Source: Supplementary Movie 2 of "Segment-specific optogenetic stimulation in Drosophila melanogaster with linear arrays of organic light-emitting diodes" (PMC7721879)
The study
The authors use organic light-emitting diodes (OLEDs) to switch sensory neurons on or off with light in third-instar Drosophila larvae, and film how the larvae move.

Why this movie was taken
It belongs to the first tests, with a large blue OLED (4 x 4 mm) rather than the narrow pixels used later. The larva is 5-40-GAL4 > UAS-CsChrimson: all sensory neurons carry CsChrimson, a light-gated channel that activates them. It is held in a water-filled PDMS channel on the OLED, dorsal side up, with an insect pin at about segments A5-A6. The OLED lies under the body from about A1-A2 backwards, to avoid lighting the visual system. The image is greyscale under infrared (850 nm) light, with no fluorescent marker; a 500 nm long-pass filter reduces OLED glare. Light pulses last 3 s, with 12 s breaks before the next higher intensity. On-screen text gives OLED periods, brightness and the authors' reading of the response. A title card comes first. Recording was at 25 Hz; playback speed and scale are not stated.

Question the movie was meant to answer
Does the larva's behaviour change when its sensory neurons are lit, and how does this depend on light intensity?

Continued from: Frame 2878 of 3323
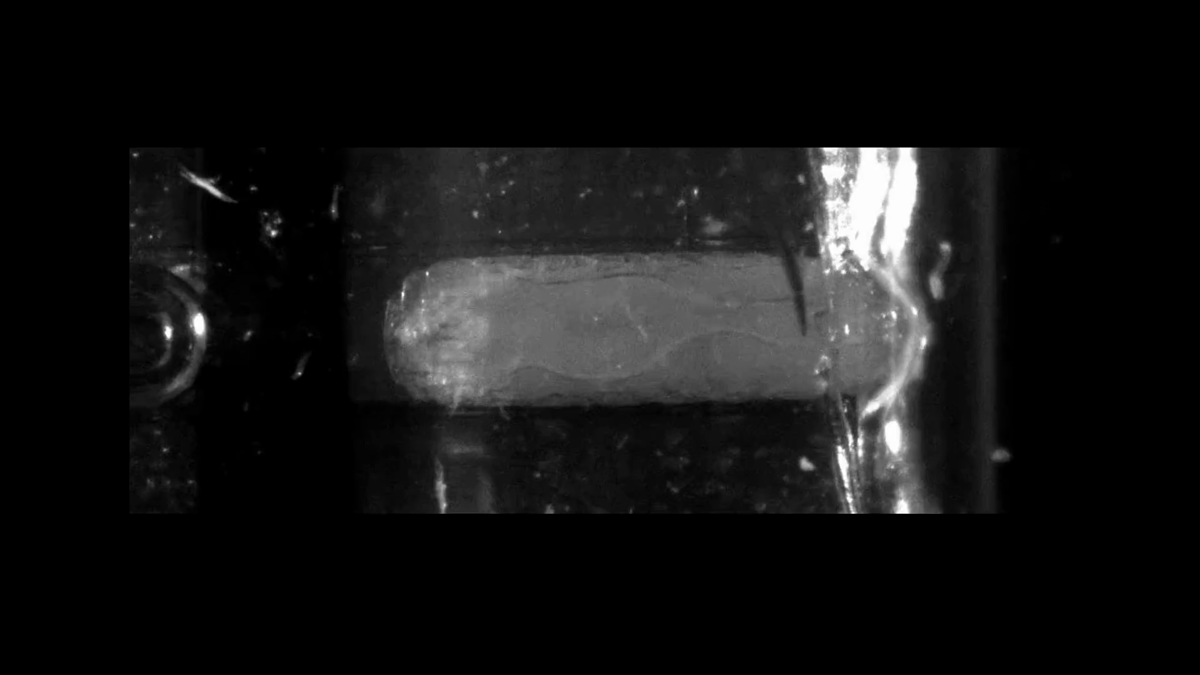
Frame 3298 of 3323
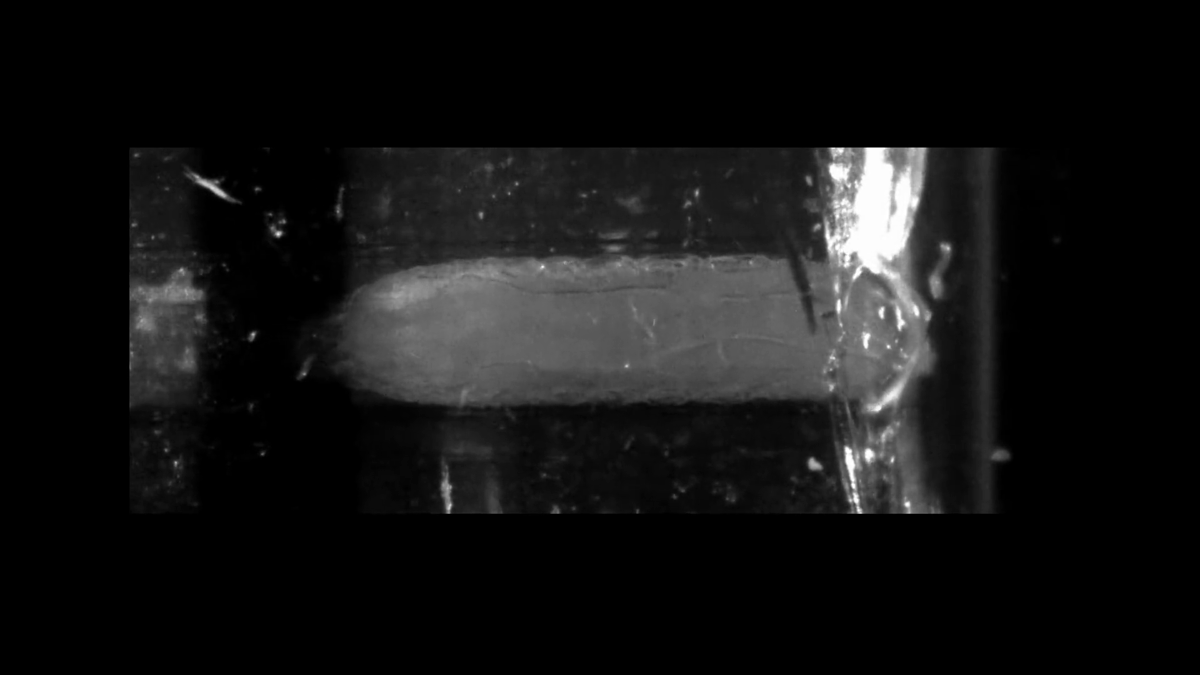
The larva brings its head out slightly sooner after the brightest pulse, but takes longest to crawl again. Its puckered front is conical about 3 s after the light and a narrow head is out by 5–6 s, against 7.5–8 s after 32 µW/mm². The hold after light is therefore not a fixed time. Probably the anterior drive had begun to fade early, as the tail refilling during light hinted, though one trial cannot exclude chance.

At 9–10 s the front half of the body shortens almost as one, without a clear wave behind it. Only at about 11 s does shortening begin near the pin and move forward; it has reached the mid-trunk now, slower than the first waves of the movie. Meanwhile the head reaches out as the tail draws in, then withdraws as the tail swells, the usual order of a stride. The cord can thus rebuild forward peristalsis, but head extension and wave generation recover at different times.

The wavy tracheal lines straighten as the trunk lengthens and bend again when the front briefly shortens, all without glare, which supports slack from body shortening. The air-water boundary retreats as the head emerges, so the piston idea regains some support.

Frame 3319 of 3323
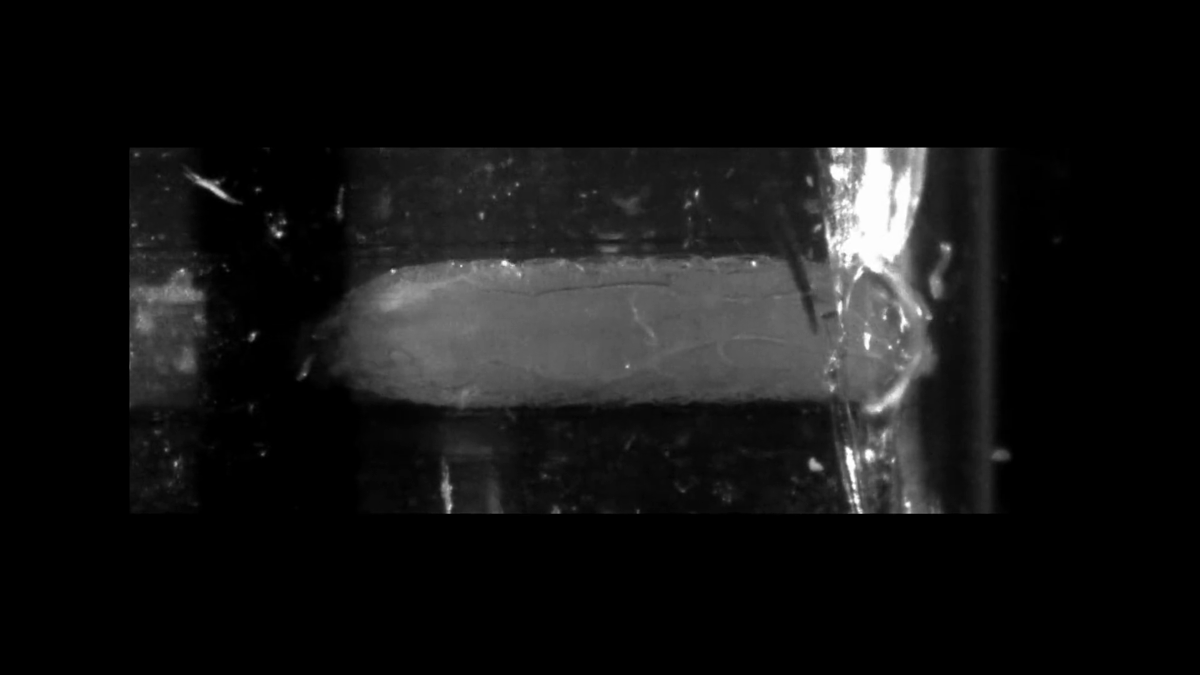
The larva ends the movie in the middle of a forward crawling stride, in the dark and without another whole-body contraction. Over about 0.7 s the band of shortening moves from mid-trunk into the anterior trunk, where the body wall wrinkles and shifts headward and the dorsal trachea on one flank bends more sharply. The head stays partly out and the tail, already refilled behind the wave, barely changes. The front moves without the tail because the tail has already had its turn. The cord has recovered its tail-to-head pattern after the strongest pulse, although the wave is still slower than at the start.

Across the series, every pulse stopped crawling waves or their slow beginnings and brought reversible shortening, which exceeded the normal stride from 2 µW/mm² upward. Brighter light did not simply prolong the hold: at 61 µW/mm² the tail refilled during stimulation and the head re-emerged sooner. One animal with rising pulses cannot separate dose from adaptation or fatigue. The companion control larva, without CsChrimson, keeps crawling through its light pulses, so native light sensing is unlikely to explain the arrest.

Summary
In this larva, CsChrimson lets light depolarise sensory neurons. The ventral nerve cord probably turns their input into motor drive across many segments, shortening body-wall muscle around incompressible haemolymph. Times assume 30 frames/s, the rate at which the 3 s pulses fit.

Before light the pinned larva crawled in place: waves ran tail to head every 2.6–3.0 s, and the head reached out as the tail pulled in. At 0.6 µW/mm² (about 17–20 s) a wave stopped in the trunk and the tail stayed in, neither end shortening beyond its normal range. At 2 (32–35 s), 9 (48–51 s), 15 (63–66 s) and 32 µW/mm² (78–81 s) both ends shortened within about half a second and stayed short. At 61 µW/mm² (93–96 s) both ends contracted, then the tail refilled during the light while the head stayed infolded. Crawling was slow to return: the first headward shortening began about 3 s after the weakest pulse and about 7.5–11 s after the others.

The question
Largely answered for this larva. Behaviour changes with light: every pulse replaced crawling waves or their slow beginnings with a held contraction (frames 523–610, 973–1057, 1429–1513, 1879–1963, 2335–2413, 2785–2869). At 0.6 µW/mm² the evidence is the arrested rhythm rather than the depth of shortening. A companion control (Supplementary Movie 3, 5-40-GAL4 crossed to CS without CsChrimson) keeps its waves through 10 s pulses from 2 to 61 µW/mm² and shows no held contraction. Its authors label a light-induced response at 32 and 61 µW/mm², where its head movements become more frequent, so native light sensing could modify the brighter pulses but does not explain the arrest.

Dependence on intensity is only partly clear. Shortening exceeded the normal stride from 2 µW/mm² upward, and onset did not visibly quicken. Head infolding was weaker at 15 than at 9 µW/mm² and strongest at 32 and 61. One pinned animal, with one rising series, cannot separate dose from starting posture, adaptation or fatigue.

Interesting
1. Crawling stayed suppressed for seconds after light, and returning waves were slower than the first ones. Lasting cord activity or inhibition of wave generation could explain this. I am confident of the pause, not the cause. Motor-neuron calcium imaging after light-off, with intensities in random order, would test it.

2. The tail refilled during the 61 µW/mm² pulse while the head stayed infolded. Posterior drive may fail through sensory depolarisation block, adaptation or altered cord output. I am confident of the movement, not the cause. Randomised intensities with sensory-axon and motor-nerve recordings would test this.

3. The head withdrew early although the OLED begins near A1–A2, suggesting abdominal input reaches anterior motor neurons. I am moderately confident, as scattered light could reach anterior sensory neurons. Masking the front, or restricting CsChrimson to abdominal neurons, would test this; silencing ascending interneurons would then probe the route.

